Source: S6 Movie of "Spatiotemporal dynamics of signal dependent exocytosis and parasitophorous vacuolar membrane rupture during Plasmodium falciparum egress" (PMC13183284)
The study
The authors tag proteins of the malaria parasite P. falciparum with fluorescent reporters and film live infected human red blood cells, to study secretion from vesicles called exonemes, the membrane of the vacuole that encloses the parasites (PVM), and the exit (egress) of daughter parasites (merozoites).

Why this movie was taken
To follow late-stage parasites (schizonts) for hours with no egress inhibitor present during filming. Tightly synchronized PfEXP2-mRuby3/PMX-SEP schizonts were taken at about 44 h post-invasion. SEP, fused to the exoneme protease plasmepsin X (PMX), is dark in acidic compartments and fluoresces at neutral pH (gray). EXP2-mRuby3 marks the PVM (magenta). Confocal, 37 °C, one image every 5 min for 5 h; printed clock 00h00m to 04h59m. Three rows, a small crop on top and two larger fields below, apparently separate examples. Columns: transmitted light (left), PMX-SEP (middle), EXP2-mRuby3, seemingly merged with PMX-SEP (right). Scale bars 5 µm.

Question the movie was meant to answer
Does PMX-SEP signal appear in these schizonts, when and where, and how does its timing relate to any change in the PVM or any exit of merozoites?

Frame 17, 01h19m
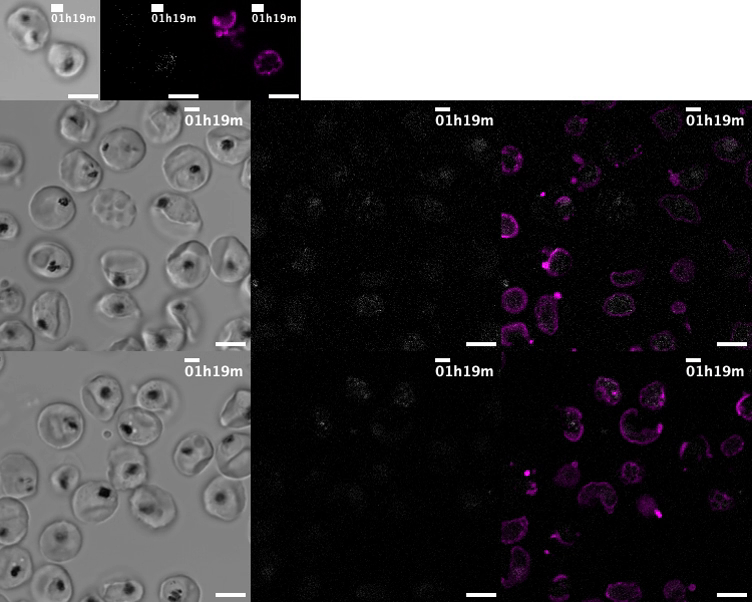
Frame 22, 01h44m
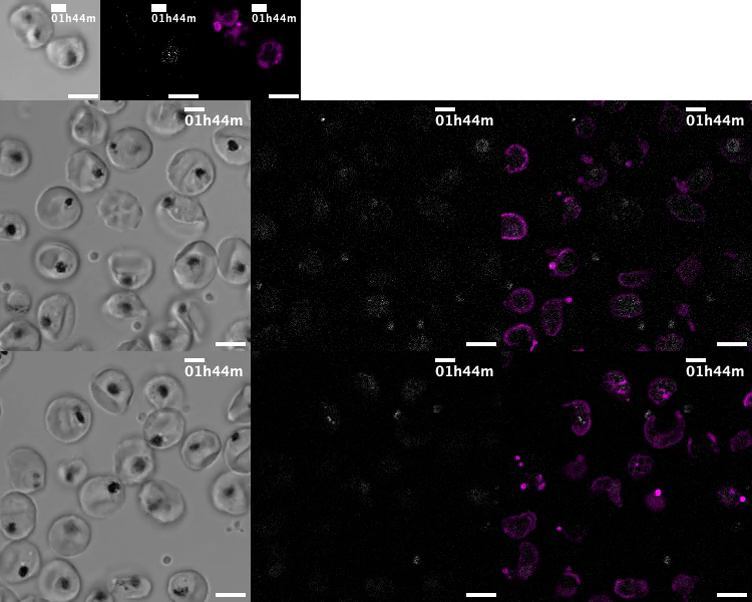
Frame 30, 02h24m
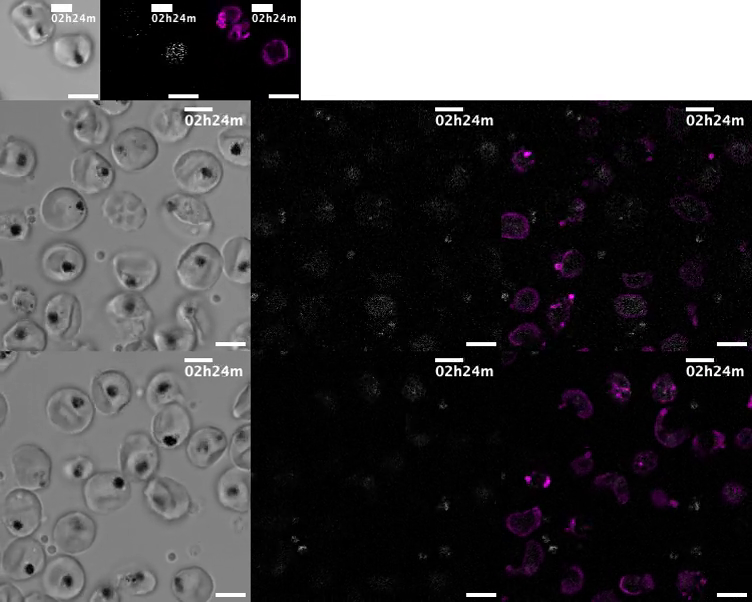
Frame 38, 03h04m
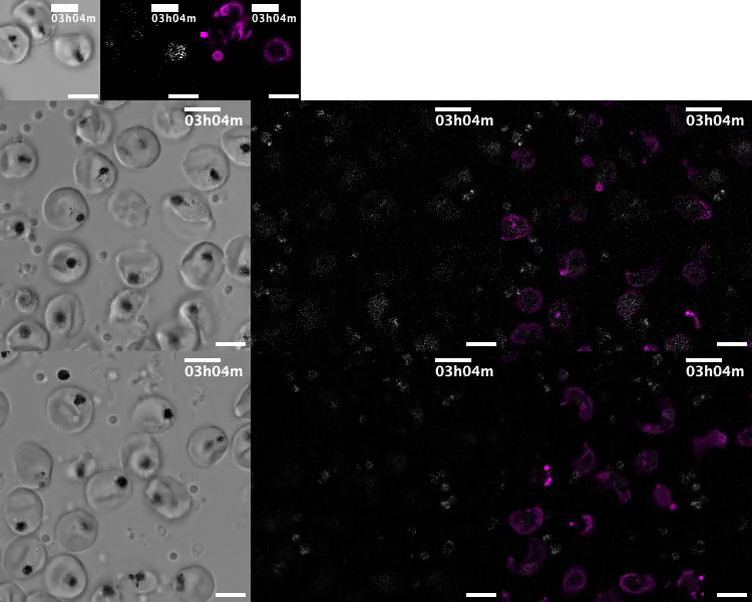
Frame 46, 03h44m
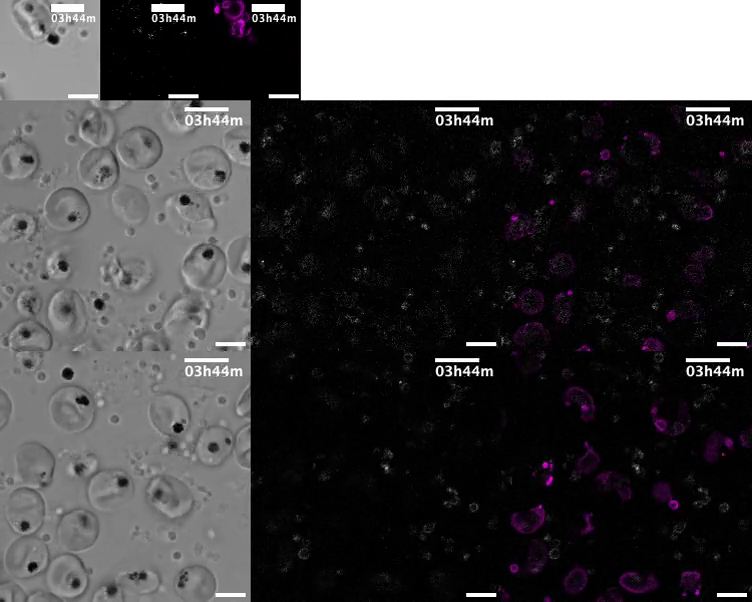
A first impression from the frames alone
PMX-SEP becomes visible tens of minutes to over an hour before the PVM breaks, and reaches a plateau. Frames show: in the small crop, PMX-SEP goes from near-background grains to a disc of distinct puncta by about 02h24m. EXP2 stays a closed ring until 03h09m, is an arc by 03h14m and a haze by 03h19m, and the host is gone by 03h24m. The brightest upper-field schizont also holds its signal inside an EXP2 rim for a long time before bursting by 03h14m. Established: SUB1 discharge and PVM rupture are usually described as late events, minutes before egress. Inference: PMX may be exposed early and gradually, or exonemes may be neutralised before fusion, with a separate later trigger for rupture. The signal stays punctate rather than filling the vacuole evenly, so PMX may stay at merozoite surfaces, at fusion sites or in non-acidic vesicles.

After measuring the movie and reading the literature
Egress protease reporter brightens long before vacuole breaks
In four malaria-parasite cells followed to their exit from the red blood cell, a reporter on an exit protease lit up about an hour and a half or more before the vacuole around them broke; the paper already reports this as a main result, apparently using one of these cells in its figure.

Tests the claim needs but cannot get here come first. There is no pH-insensitive PMX tag, no untagged control, no vacuolar protease assay and no ML10 added after the rise. The timing is therefore seen; the cause is not.

In 4 of 4 schizonts that I could follow to egress, PMX-SEP is present for about 90 minutes or more while an EXP2 rim persists. They were chosen for being visible and egressing. The top-crop cell is flat for nearly an hour, rises slowly from about 00h54m, quickly from about 01h49m, and slows after about 02h29m. Its EXP2 ring is closed until 03h09m, an arc at 03h14m, a haze at 03h19m and gone at 03h24m. The upper-field cell is above background by 00h24m, levels for about an hour, and bursts by 03h14m. Two lower-field cells rise from about 4 to 9-10 and egress by 02h44m to 02h49m. The top cell's plateau is only a slowing (p=0.046).

Measurements against a broad claim: in a rough survey of 28 EXP2 seeds, only 3 gave a clear rise ending in loss, all among these four cells. Most were flat or falling, many without egress in the film; tracking errors and unhealthy or younger cells were not separated. EXP2 dimmed threefold early in the top cell. With one plane every five minutes, focus may shape individual steps.

The ML10 movie S7 shows no rise, but one ML10 cell in S4D Fig seems to brighten late and several +ML10 cells in S2C Fig are above zero. S2 and S3 movies cover only the last half hour.

Best explanation, inferred: progressive PKG-dependent exposure to neutral pH, most simply by exocytosis. Fig 6 supports an acidic pool at 44 hours. Neutralisation of unfused vesicles is not excluded, since the signal stays punctate. A separate rupture trigger is equally untested against slow build-up to a threshold.

Nothing biological is left as new. The paper's abstract and Fig 5 state that exocytosis begins about three hours before egress; Fig 5A appears to show this very cell, Fig 5B gives 196.5±8.4 minutes in 13 schizonts, S5 Fig plots the curves, and Fig 8 gives the two-signal model. The reviewer exchange contains the rivals and the suggested control. Earlier work placed SUB1 discharge minutes before egress. The finding was read correctly from stills and is already a headline of the paper.

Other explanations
1) PKG-dependent neutralisation of exonemes before fusion, about 25%. For: punctate signal; raised by reviewer 2. Against: ML10 does not alter the 40 h signal (Fig 6E, n=27 and 23), but that tests early acidification, not late neutralisation. Not excluded.
2) New, not yet acidified PMX, about 5%. Against: no rise in ML10 at 44 h, while the 40 h signal is ML10-insensitive.
3) Focus, drift or display as the whole rise, about 3%. Against: four cells in three panels with rims visible. Focus may shape single steps.
4) Autofluorescence, about 2%. Against: S7 shows no rise. No untagged control in this set.
5) Early discharge is spurious and only the last minutes matter (reviewer 1). Overlaps the favoured reading: activity was not measured, so not tested.

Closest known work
PMC13183284 (opened): nearest; same movie, finding and interpretation. Left as new: only my phase slopes and per-cell traces, not new biology.
PMC3649973 (opened, passages): PKG needed for SUB1 discharge; processing within minutes of C1 wash-out; inhibitor-synchronised, no hours-long phase in passages read.
PMC4024747 (opened, passages): SUB1 discharged minutes before egress, the view this contrasts with.
PMC11731718 (opened, passages): PP1, rounding and secretion; no live exocytosis reporter in passages read.
PMC9352755 (opened, passages): PMX cleaves exoneme and microneme substrates before discharge, rhoptry ones after; no live timing in passages read.
PMC7042697 (not opened): PfERC, search abstract only.

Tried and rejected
Fixed-disc upper-cell trace gave a false onset near frame 13; replaced by retracking. First spot count was contaminated by labels; masked count rises 8 to 33 (upper) and 2 to 14 (lower) over frames 6-60 but does not separate merozoites from schizont puncta. The top-row right panel holds no SEP in green, so S6 and S7 levels are not directly comparable. S3 traces are unreliable after rupture, so used by eye. The 28-seed survey has duplicate and wandering tracks, so it counts against a general rate but gives none. In S9 only mean whole-frame brightness was read; not used as evidence.

